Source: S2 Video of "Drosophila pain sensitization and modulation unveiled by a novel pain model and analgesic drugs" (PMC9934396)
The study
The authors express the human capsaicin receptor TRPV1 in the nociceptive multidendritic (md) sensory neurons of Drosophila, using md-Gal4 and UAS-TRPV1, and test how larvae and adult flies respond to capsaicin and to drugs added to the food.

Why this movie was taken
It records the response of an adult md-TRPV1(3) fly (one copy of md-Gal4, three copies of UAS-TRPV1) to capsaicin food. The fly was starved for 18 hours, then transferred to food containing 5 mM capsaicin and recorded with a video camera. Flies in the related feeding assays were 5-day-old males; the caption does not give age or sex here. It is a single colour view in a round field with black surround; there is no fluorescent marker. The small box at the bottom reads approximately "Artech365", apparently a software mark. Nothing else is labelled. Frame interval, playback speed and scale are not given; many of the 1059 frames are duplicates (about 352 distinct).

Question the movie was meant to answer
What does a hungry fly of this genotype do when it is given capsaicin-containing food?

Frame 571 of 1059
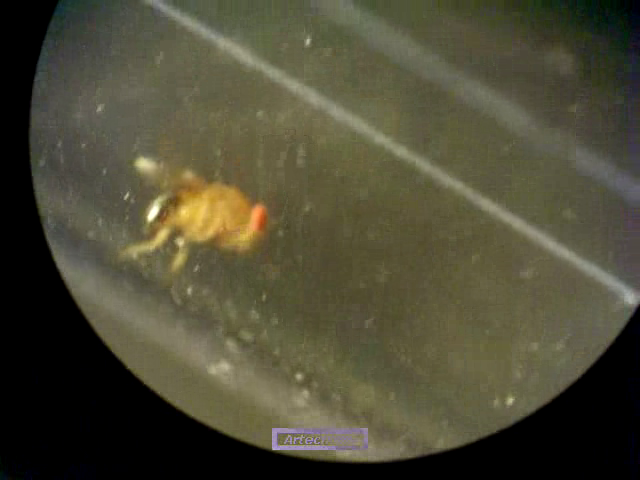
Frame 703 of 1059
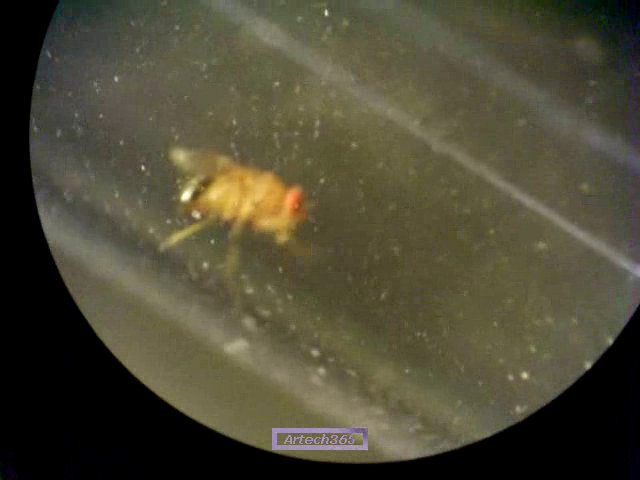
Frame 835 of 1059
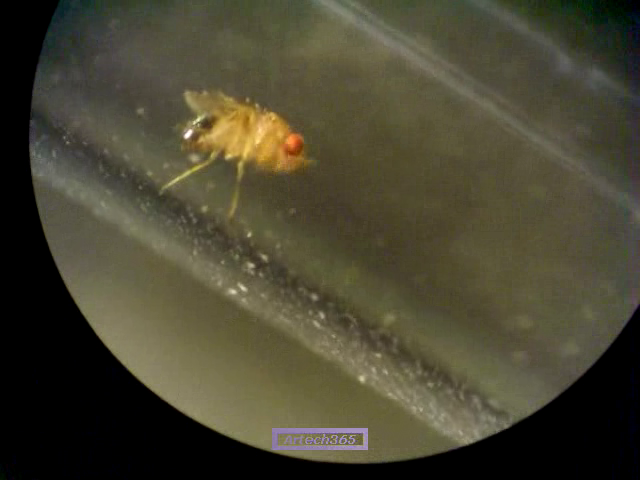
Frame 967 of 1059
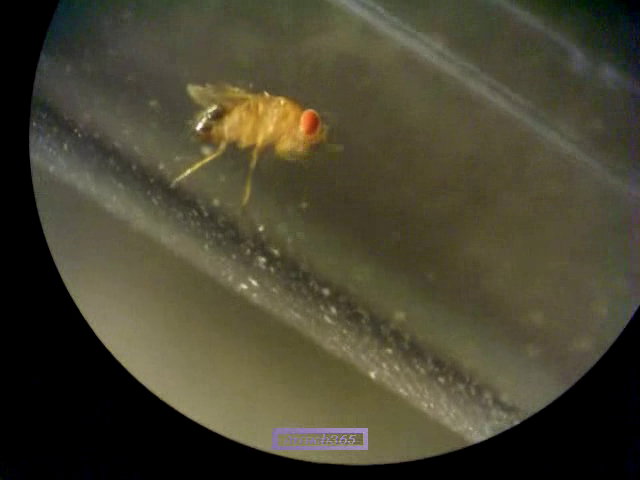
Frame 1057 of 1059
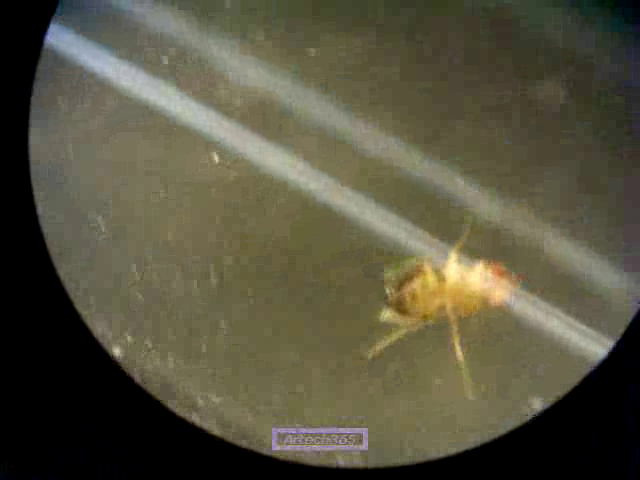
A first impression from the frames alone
Long, repeated cleaning of the fully extended proboscis by a starved fly. Seen: the proboscis comes out again and again (577-613, 645-655, several times at 709-783, 845-869, 919-953) while the forelegs lie along it and pass its tip. The only thing visibly touching it is the fly's own legs. Established: proboscis cleaning is part of fly head grooming, and contact chemicals can trigger grooming. Inference: concentrating on the mouthparts for so long, when hunger should favour searching or feeding, suggests something irritating there. Capsaicin could act through TRPV1-expressing cells or the fly's own irritant sensors. Dust or ordinary grooming remains possible because no control fly is shown.

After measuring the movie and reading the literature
Fly given capsaicin repeatedly rubs its mouthparts
One hungry fly engineered to sense capsaicin stops on the vial wall and repeatedly pushes out its mouthparts while its front legs move along them, which is the behaviour the authors already describe for this video.

What could not be tested comes first. The movie holds one fly and no control adult, and the other movie shows larvae. The sip that should precede the rubbing is not visible, because the first third is mostly out of focus. Cause and mechanism therefore rest on the authors' statements.

The behaviour itself is there. The fly stops on the vial wall, stands on its mid and hind legs, and repeatedly pushes out its proboscis. In 9 of 9 extension bouts, scored unblinded, a foreleg lies along or passes the pale labellum; contact is inferred from overlap in one view. The reach of tissue below the eye rises from 33 +/- 2 px to peaks of mostly 53-70 px. At a middle cut-off 72 of 224 kept frames pass (32%; 25-45% across cut-offs), or 69 after removing three frames that are leg. 'Repeated' is right. 'Long' overstates it: bouts span at most about 35 file frames, and the forelegs also rub each other and the rest of the head. The proboscis also protrudes in two earlier stretches without evident stroking, which simple cleaning does not predict. No frame interval is given, so I quote no seconds.

The source paper already gives both the observation and the explanation. Its Results say, citing this video, that flies sip briefly, run away and 'vigorously rubbed and pulled on their mouthparts with their front legs'. It reports md-Gal4 label in the mouthpart and control flies without nocifensive behaviour on the same food (legends only, since those supplementary figures could not be opened). Fig 1 plots eating and Fig 2 survival, including dependence on TRPV1 copy number and an inhibitor; neither plots rubbing. A reviewer asked for the rubbing to be quantified; the reply to that point gives drug controls.

I favour TRPV1-driven irritation of the mouthparts (about 70%), an inference from the authors' controls. Ordinary or dust-driven grooming is the main rival (about 18%), because proboscis grooming is a normal head-grooming act. The fly's own sensing is less likely (about 8%): wild-type flies do avoid capsaicin and quinine can trigger grooming, but single-transgene controls reportedly ate the food. Related work gave TRPV1 to other adult sensory cells and found capsaicin aversion only when two groups were combined.

Verdict: real, correctly seen and already stated in the source paper. All that is new is a frame count in one fly. Low interest.

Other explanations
1. Ordinary or debris-driven head grooming (about 18%). For: proboscis grooming is a routinely scored part of fly head grooming (PMC5614557, PMC11026096), the forelegs also rub each other and the rest of the head here, and specks are visible on the wall. Against: the authors say controls showed no nocifensive behaviour. Untested: a scored vehicle control.
2. The fly's own irritant or bitter sensors, without TRPV1 (about 8%). For: wild-type flies avoid capsaicin in a painless-dependent way, with proboscis extension reduced (PMC7305228), and quinine or Gr33a neurons can trigger grooming (PMC4107972). Against: Gal4-only and UAS-only flies reportedly kept eating 5 mM capsaicin food; Canton-S and md-Gal4 flies survived on it (Fig 2). Untested: painless background.
3. Wiping off food residue after a sip, without irritation (about 4%). For: a sip is expected just before. Against: no residue is resolved, and controls ate longer without reported rubbing.
4. Imaging artefact: rejected; labellum and legs are resolved in consecutive frames.

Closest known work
Nearest: the source paper PMC9934396 (opened): same fly, same behaviour, same explanation. Left as new: only a frame-by-frame count in one fly.
PMC6038230 (opened, passages): TRPV1 in painless plus dTRPA1 cells together confers capsaicin aversion in proboscis-extension and feeding tests, but not in either cell group alone; other drivers, no grooming in the passages read.
PMC7305228 (opened, passages): wild-type flies avoid capsaicin through painless; no grooming passage found.
PMC4107972 (opened, passages): LPS, E. coli, quinine and Gr33a neurons trigger grooming in decapitated flies from wings and legs; mouthparts not tested.
PMC11026096 and PMC5614557 (opened, passages): proboscis grooming is a scored head-grooming act; mechanosensory stimuli.
PMC11298632 (abstract only): bumblebees groom a noxiously heated antenna more; other insect and stimulus.

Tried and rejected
Colour-based reach as a pure proboscis measure: it also picks up forelegs (577-579, 805), so bouts were checked by eye. Timing in seconds: no frame interval. Control comparison in S1 Video: larvae only. Seeking the triggering sip in frames 1-300: fly out of focus or out of view. Opening the supplementary PPTX figures: not available. Searches for irritant-induced proboscis grooming in adult flies: nothing closer than the source paper.

